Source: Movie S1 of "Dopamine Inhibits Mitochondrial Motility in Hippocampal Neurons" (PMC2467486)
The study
The authors culture hippocampal neurons from E18 rat embryos, label their mitochondria with a lentivirus encoding MitoEYFP, and use time-lapse fluorescence microscopy to test whether dopamine, and drugs acting on its D1 and D2 receptors, affect mitochondrial movement in axons.

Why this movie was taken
It is the untreated baseline recording, made before dopamine (30 nM) is added; a separate movie covers the period after. Green is EYFP in mitochondria. Neurons were imaged at 17-21 days in culture, at 37°C, with a 63x oil objective. The paper analyses axon segments about 50-80 µm long, roughly 100-150 µm from the cell body. Blue lines are drawn on the frames; the paper does not explain them, but they probably mark the axon segment analysed. Frames were normally taken every 30 s. The caption says two hours, but the printed clock runs from 00:00:00 to 01:24:00 (apparently h:min:s). No scale bar.

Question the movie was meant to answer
How do individual mitochondria in the axon behave over time without added dopamine: do they stay in place, move back and forth, or travel along it?

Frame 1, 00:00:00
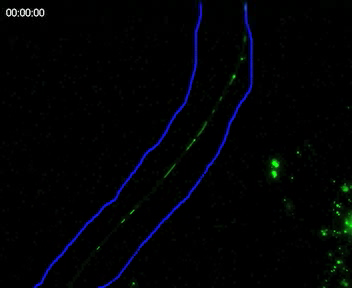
A hippocampal axon at about three weeks in culture runs between the drawn lines, its mitochondria made visible by MitoEYFP. It has to power ion pumping, vesicle cycling and calcium handling far from the cell body, so it distributes mitochondria along its length. In neurons generally, kinesin-1, coupled through Miro and TRAK adaptors, carries them outward on microtubules whose plus ends point away from the soma, and dynein brings them back. Anchors such as syntaphilin, and local calcium acting through Miro, hold many in place, often near presynaptic boutons. Dopamine receptor signalling could shift this balance between transport and docking; this recording sets the untreated baseline.

At the start, the axon holds roughly eleven separate mitochondria in single file, from near-round dots to slender rods aligned with the shaft, as expected in so narrow a process. Spacing is uneven: they are closer together in the upper half, with long, nearly empty stretches lower down. A faint signal joins them, probably a little EYFP in the axoplasm. The bright clumps outside the lines do not follow this axon and may be debris or parts of another labelled cell. One frame cannot show which mitochondria are docked or moving, nor which end faces the soma.

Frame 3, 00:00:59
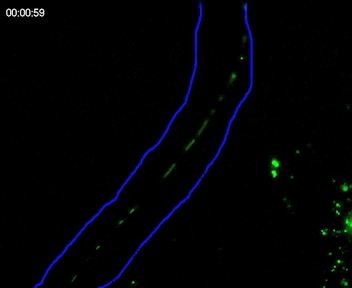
Most of the axon's mitochondria stay docked over this first minute, while one appears to be on the move. The near-round and rod-shaped mitochondria of the upper and middle shaft hold their places and order, as expected if tethers or stalled motors keep them on the microtubules. In the lower of the closely paired short mitochondria, a slight shift away from its partner may be the start of slow creep, but it is barely larger than the measurement error.

A slender mitochondrion now lies near the lower end of the segment, in shaft that was empty at 23 s. It probably travelled in from just beyond the field, a short trip that kinesin or dynein could make in about half a minute. With the soma's direction unknown, the motor cannot be named, and arrival from out of focus is possible.

The broader mitochondria and lost axoplasmic signal more likely reflect a focus change than swelling or loss of EYFP.

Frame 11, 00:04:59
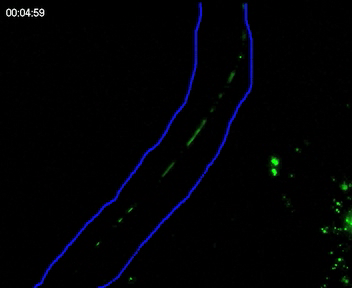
One mitochondrion makes a long, one-way run through an otherwise docked population, which supports the earlier reading that it had travelled into the segment. The slender newcomer leaves the lower end, reaches the single short mitochondrion by 1:59, lies between the closely spaced pair at 2:59 and just above it at 3:23, then reaches the lower tip of the lowest long rod by 3:59, all without visible reversal. One motor type probably dominates, though its identity remains unknown. The residents it passes are still in place afterwards, so moving and docked mitochondria share this narrow axon.

A second organelle is probably coming the other way. Extra signal lies beside the oblong mitochondrion near the top at 3:59 and on the broad one below it at 4:23, which fits a run down the axon.

The two middle long rods hold their lengths and the gap between them until 4:23. At 5:00 the gap fills and their combined signal rises by roughly 30%, so one or both travellers have probably arrived there, rather than one rod creeping onto the other. Matrix EYFP alone cannot show whether any membranes have joined.

The paired short mitochondria have not continued to separate, so their earlier slight shift was probably not sustained creep.

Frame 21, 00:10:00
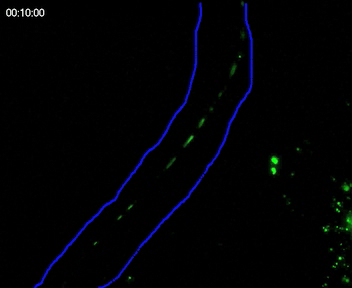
The axon now carries mitochondria in the opposite direction, in two successive runs. A rod-shaped mitochondrion emerges just below the lowest long rod by 6:00, reaches the upper member of the short pair at 6:23 and the single short mitochondrion at 7:00, and has left the segment by 8:00. It lines up with the organelle that appeared near the top at about 4:00, so a second mitochondrion travelling down is likelier than the earlier traveller reversing, though uniform EYFP cannot prove it. The residents it passes remain in place, so their docking survives close encounters in the narrow shaft.

A further mitochondrion starts down from the top of the segment at 7:23. It lies below the oblong mitochondrion at 8:00, on the broad one at 8:23, beside the lower small dot at 9:00 and on the long rods at 9:23, and has reached the middle rod at 10:00, where the signal is much brighter. Faint signal just below the broad mitochondrion at 7:23 may be the first, upward traveller continuing.

The two joined rods separate again by about 6:23, which fits passing organelles better than fusion. Between about 6:00 and 8:23 the upper rod loses roughly a third of its length and brightens, and the broad mitochondrion shifts about 1 µm up the axon if the segment spans 50-80 µm, so residents also make small adjustments. Baseline traffic is thus bidirectional but carried by few organelles.

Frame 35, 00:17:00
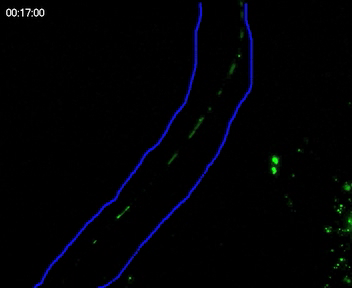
Two mitochondria run down the axon past the docked residents, and then one comes back up. The traveller on the middle rod at 10:00 emerges below it by 11:00 and reaches the lowest long rod by 11:23, whose total signal roughly doubles, so at least one organelle has paused beside it. One body is clear of that rod by 12:00 and another by 13:00. They pass the short pair at about 14:00, both lie below the single short mitochondrion at 15:00, and one is at the lower edge at 15:23. If the segment spans 50-80 µm, the leading part of this traffic covered roughly 0.1-0.2 µm/s between 13:23 and 14:23 and faster, about 0.2-0.4 µm/s, in the next half minute, plausible for motor transport with pauses.

A slender mitochondrion is near the lower end at 16:00, at the single one by 16:23 and between the short pair at 17:00. The bridge across the pair is therefore best read as this upward traveller, not fusion. It may be one of the two returning or a new arrival. Extra signal at the top of the segment at 17:00 may be a new arrival there.

The upper two long rods look continuous from about 12:00 onward, after the travellers have left them. This longer association makes fusion more plausible than I suggested, though end-to-end contact would look the same.

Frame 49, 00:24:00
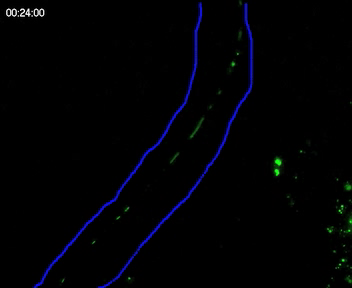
Mitochondria now cross the segment in both directions while the residents stay docked. The one that bridged the short pair at 17:00 is going up: it lies just above the pair at 17:23, lengthens the outline of the lowest long rod at 18:00 and lies between that rod and the joined rods at 18:23. The slender body just below the pair at 18:00 is probably a second upward traveller, above the pair by 18:23.

Another runs the whole way down. It starts near the top at 17:00, is beside the small dots by 18:00-18:23, emerges below the lowest long rod by 20:00, lies between the pair at 21:00 and just above the single short mitochondrion at 21:23, and is near the lower end at 22:00. The brief joinings of the pair thus come from travellers of both directions. The mitochondrion at the lower end at 24:00 is a separate arrival.

Near the top, upward-moving signal passes the broad mitochondrion between 20:00 and 21:23 and runs on past the small bright dot. The broad mitochondrion then becomes a bright, compact body with a faint tail. It is shorter and its peak about twice as bright, but its total EYFP is close to what it was before, so contraction, or two overlapping organelles sliding together, fits better than losing a neighbour or half of itself. The two upper long rods stay continuous, which keeps fusion plausible but unproven.

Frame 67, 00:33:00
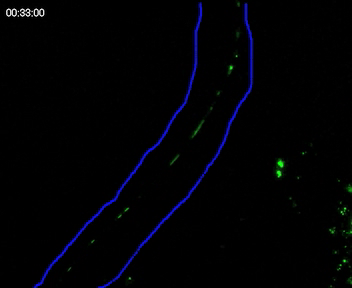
Mitochondria travelling in opposite directions pass each other in the lower shaft while the residents stay docked. The one at the lower end goes up the axon: it reaches the single short mitochondrion by 25:23, the lower member of the short pair at 26:00 and the stretch below the lowest long rod at 27:00, crosses the joined rods from about 28:00, and is near the top by 31:23. If the segment spans 50-80 µm, it averaged roughly 0.1-0.2 µm/s over seven minutes, a sustained one-way run that one motor type probably dominates.

A second mitochondrion comes down. First seen near the top at about 25:00, it is at the lower end of the joined rods at 26:23 and meets the upward traveller between the lowest rod and the short pair at about 27:00. It lies between the pair at 28:23 and 29:00, so it probably pauses there, then reaches the single one by 30:00 and is near the lower end at 30:23. A third goes up: it is at the lower edge at 28:00, just below the single mitochondrion at 28:23, above the pair at 29:00 and below the lowest rod at 29:23. Opposing traffic can therefore share this narrow shaft without displacing docked mitochondria.

The pair separates again once the second traveller leaves, so passing traffic explains its joining better than fusion. The upper two rods remain continuous, favouring a stable association. Another mitochondrion appears near the lower end at 33:00.

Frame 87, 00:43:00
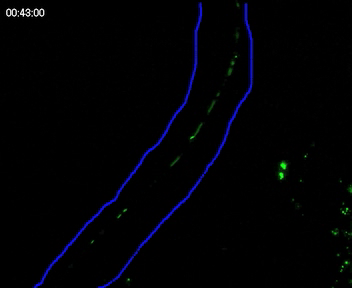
The long, apparently continuous mitochondrion in the middle of the shaft comes apart, which weakens my earlier "stable association" of the upper two rods. It lengthens up the axon by 34:23 and stays continuous until 39:23. By 40:23 there is a gap, and the upper portion then moves up to overlap the neighbouring small mitochondrion while the lower portion holds its place. Local motor pulling on one of two abutting mitochondria would explain this, but so would Drp1-driven fission after true fusion; matrix EYFP cannot separate them.

A traveller comes down through this region at the same time. It starts near the top at 38:23, passes the broad mitochondrion at about 40:00, reaches the upper portion at 41:00 and then becomes the bright tip of the lower portion at 41:23, where it still lies at 43:00. The gap opens just before it gets there, so it probably did not split the rods by contact.

Below, the mitochondrion at the lower end at 33:00 runs up quickly: it is above the single short one at 33:23, at the lowest rod at 34:00 and on the joined rods at 34:23, roughly 0.3-0.5 µm/s if the segment spans 50-80 µm. The lower shaft then goes quiet, with the short pair and single mitochondrion docked.

Nearer the top, the compact bright body spreads back into a rod by 34:23, so lasting rounding now looks unlikely. At 43:00 a small body begins to separate from its upper end, either a division product or an overlapping organelle leaving.

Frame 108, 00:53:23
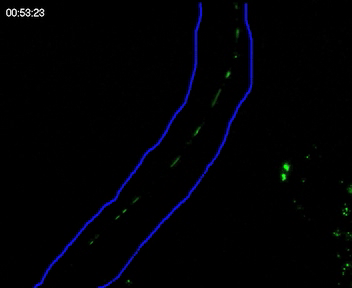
Two mitochondria leave the middle rod and run down the axon one after the other, while the docked set mostly stays put. The bright tip was a separate mitochondrion. It stays there until about 45:23, creeps toward the lowest rod from 46:00 to 48:00, then runs: it is beyond the lowest rod by 49:00, at the lower member of the short pair at 50:00 and at the single one at 51:00, and it reaches the lower edge at 53:00. A pause of about four minutes, slow creep and then a run fit motors that engage weakly before one takes over. A second body extends the middle rod's lower end at 50:00, is detached by 50:23, lingers above the short pair from 52:00 to 53:00 and nears it at 53:23.

The middle rod is shorter after this second departure, so loss of an overlapping neighbour explains its shortening, although budding by Drp1-driven division would look the same. A faint small body remains below it.

Near the top, the small body that separated from the broad mitochondrion moves up and joins the oblong mitochondrion at 45:00. The broad one loses about 40% of its signal and the oblong one gains nearly the same amount, so one organelle's worth of matrix has changed place. This is a short upward transfer, through division or release of an overlapping neighbour.

Between them, the upper rod reaches up to touch the broad mitochondrion at 50:00 and has drawn back by 52:00, when the broad one is brighter; an organelle passing between them would fit.

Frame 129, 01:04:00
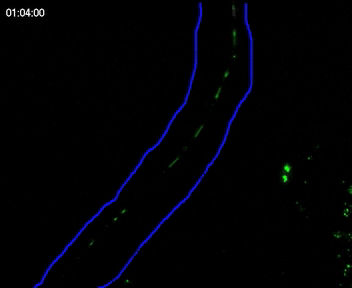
One mitochondrion runs almost the whole visible axon upward past the docked residents, after another has left downward. The downward traveller passes the short pair at 54:00 and the single mitochondrion by 55:00, and is no longer visible at 56:00.

A brighter mitochondrion then appears near the lower end at 57:00 and goes up. It is at the single one at 58:00, at the lower member of the pair at 59:00, above the pair at 60:00 and on the lowest long rod at 61:00. It adds length and brightness to the upper end of the middle rod at 62:00, then reaches the broad mitochondrion at 63:00 and the stretch below the oblong one at 63:23. There the signal grows by about half and is still raised at 64:00, so the traveller has probably stopped alongside it. If the segment spans 50-80 µm, it averaged roughly 0.1-0.2 µm/s. It is much brighter than the one that left, so a new arrival is likelier than a reversal, though the latter cannot be excluded.

The middle rod has regained length by 59:00, so its earlier shortening now looks less like division. The dim body below it persists but creeps about 1 µm down the axon, so it is not firmly docked. The upper rod shortens by about 58:00 and stays short, through departure of an overlapping neighbour, division or contraction. The pair and single mitochondrion stay put.

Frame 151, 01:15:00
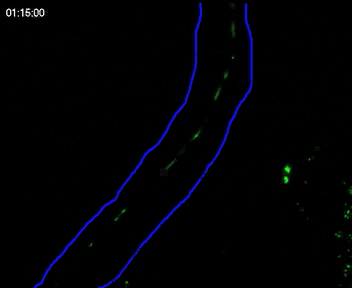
Most of the axon's mitochondria remain docked, and the clearest traffic is a pair of mitochondria running up the axon in succession. A short one is near the lower end at 70:23, at the single mitochondrion at 71:00, just below the short pair at 71:23, above it at 72:00 and on the lowest long rod at 72:23. A longer, slender one follows: below the single mitochondrion at 71:23, between it and the pair at 72:23, and bridging the pair at 73:00. Two organelles moving in the same direction so close together probably use the same class of motor. After 73:00 the recorded image of the lower shaft hardly changes, so the bridge still shown at 75:00 cannot be taken as a stalled traveller or fusion.

The middle rod becomes compact and brighter by 66:00, keeping its lower end in place. It loses about a third of its length while its total EYFP stays almost the same, so contraction, or two overlapping bodies sliding together, fits better than loss of a neighbour. At 73:00 it is slightly longer with a bright centre, and its signal rises by about half just when the first upward traveller is due there. That change is therefore probably an arrival, not the rod recovering its shape. The dim body below it persists but keeps creeping down the axon, which argues against firm docking.

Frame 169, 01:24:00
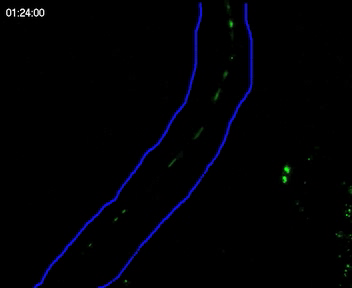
The axon's docked mitochondria are still in place at 84:00, but transport between 75:00 and then cannot be judged, because compression leaves the recorded image largely un-updated until a fresh view at 84:00. The absence of travellers in the lower shaft is therefore not evidence that traffic slowed.

In that fresh view the short pair is distinct again and the single short mitochondrion holds its place, so the slender traveller has moved on from between the pair and had not fused with it lastingly. The middle rod is longer, slender and even, without its bright centre. The mitochondrion that probably joined it at 73:00 may have left, and the rod may have relaxed from its compact shape, in an order that cannot be recovered. The dim body below the middle rod is now barely detectable.

Near the top, the rod has been replaced by a bright, compact body with a faint tail, with more signal above it. This repeats the earlier reversible change, and contraction, division or a departing neighbour remain possible; the lengthening shown at 81:00 is too degraded to use.

Over the 73 minutes that are well recorded, this untreated axon keeps most mitochondria docked while a minority travels both ways, with pauses, and the 84:00 view shows the lower docked set still holding.

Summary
This axon supplies distant sites with energy and calcium buffering by combining docked mitochondria with a smaller moving pool. In other neurons, kinesin-1 and dynein move mitochondria along microtubules, and syntaphilin [PMC4930613] and calcium-sensitive Miro [PMC4211407] help hold them; none of these is labelled here. At 00:00 about eleven mitochondria lie in single file. The short pair and the single short mitochondrion below it keep their order to 84:00, shifting by only about 1 µm. Travellers pass them up the axon at 1:00-5:00, 16:00-19:00, 24:00-31:23 (with another at 28:00-29:23), 33:00-34:23, 57:00-63:23 and, two in succession, 70:23-73:00. They pass down at 4:00-8:00, 7:23-15:23 (two organelles), 17:00-22:00, 25:00-30:23, 38:23-53:00 and 50:00-55:23. From 73:00 to 84:00 the recorded image hardly updates, so traffic then is unknown.

The middle and upper populations rearrange more slowly. Two middle rods look joined from about 12:00 to 39:23 and are apart by 40:23, after which the upper portion moves up the axon. Some residents gain or lose length as travellers reach or leave them; two compact with little change in total signal. Contact, overlap, fusion and division cannot be separated with matrix EYFP.

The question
Without added dopamine, most mitochondria stay in place, a minority travel along the axon, and travel occurs about equally both ways. The movie answers this well for staying and travelling. The clearest runs cross most of the segment without visible reversal: up at 24:00-31:23 and 57:00-63:23, down at 17:00-22:00. If the segment is 50-80 µm long, runs averaged roughly 0.05-0.5 µm/s including pauses. No individual is clearly seen to move back and forth, but a mitochondrion that turns round beyond the edge of view would be missed. The soma's direction is unknown, so runs cannot be called anterograde or retrograde. This is one axon, and it cannot show dopamine's effect.

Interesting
1. Travellers pause beside residents. One stayed about four minutes at the tip of the middle rod (41:23-45:23), crept, then ran out of the segment by 53:00; another lay between the short pair at 28:23-29:00. Those places may be boutons or shared docking sites, or crowding may slow passage. I am fairly sure of the pauses, unsure of the cause. Faster imaging with a synaptophysin marker, with and without syntaphilin, would test this.

2. Matrix is handed between residents near the top. At 43:00-45:00 a small body leaves the broad mitochondrion, which loses about 40% of its signal, and joins the oblong one above it, which gains nearly the same amount. At 63:23-64:00 a long-distance traveller appears to stop there too. Division followed by fusion, or release and re-docking of a neighbour, would both fit. Photoactivating one mitochondrion's matrix would show whether contents mix, and would also test whether the two middle rods truly fused.

3. The broad mitochondrion (about 21:00) and the middle rod (66:00) become shorter and brighter while their total EYFP stays nearly constant. This favours contraction or overlapping bodies sliding together over loss of a piece. Contraction might be linked to calcium or membrane potential; confidence in the cause is low. An outer-membrane marker, calcium or TMRM imaging and Drp1 inhibition would help distinguish these.

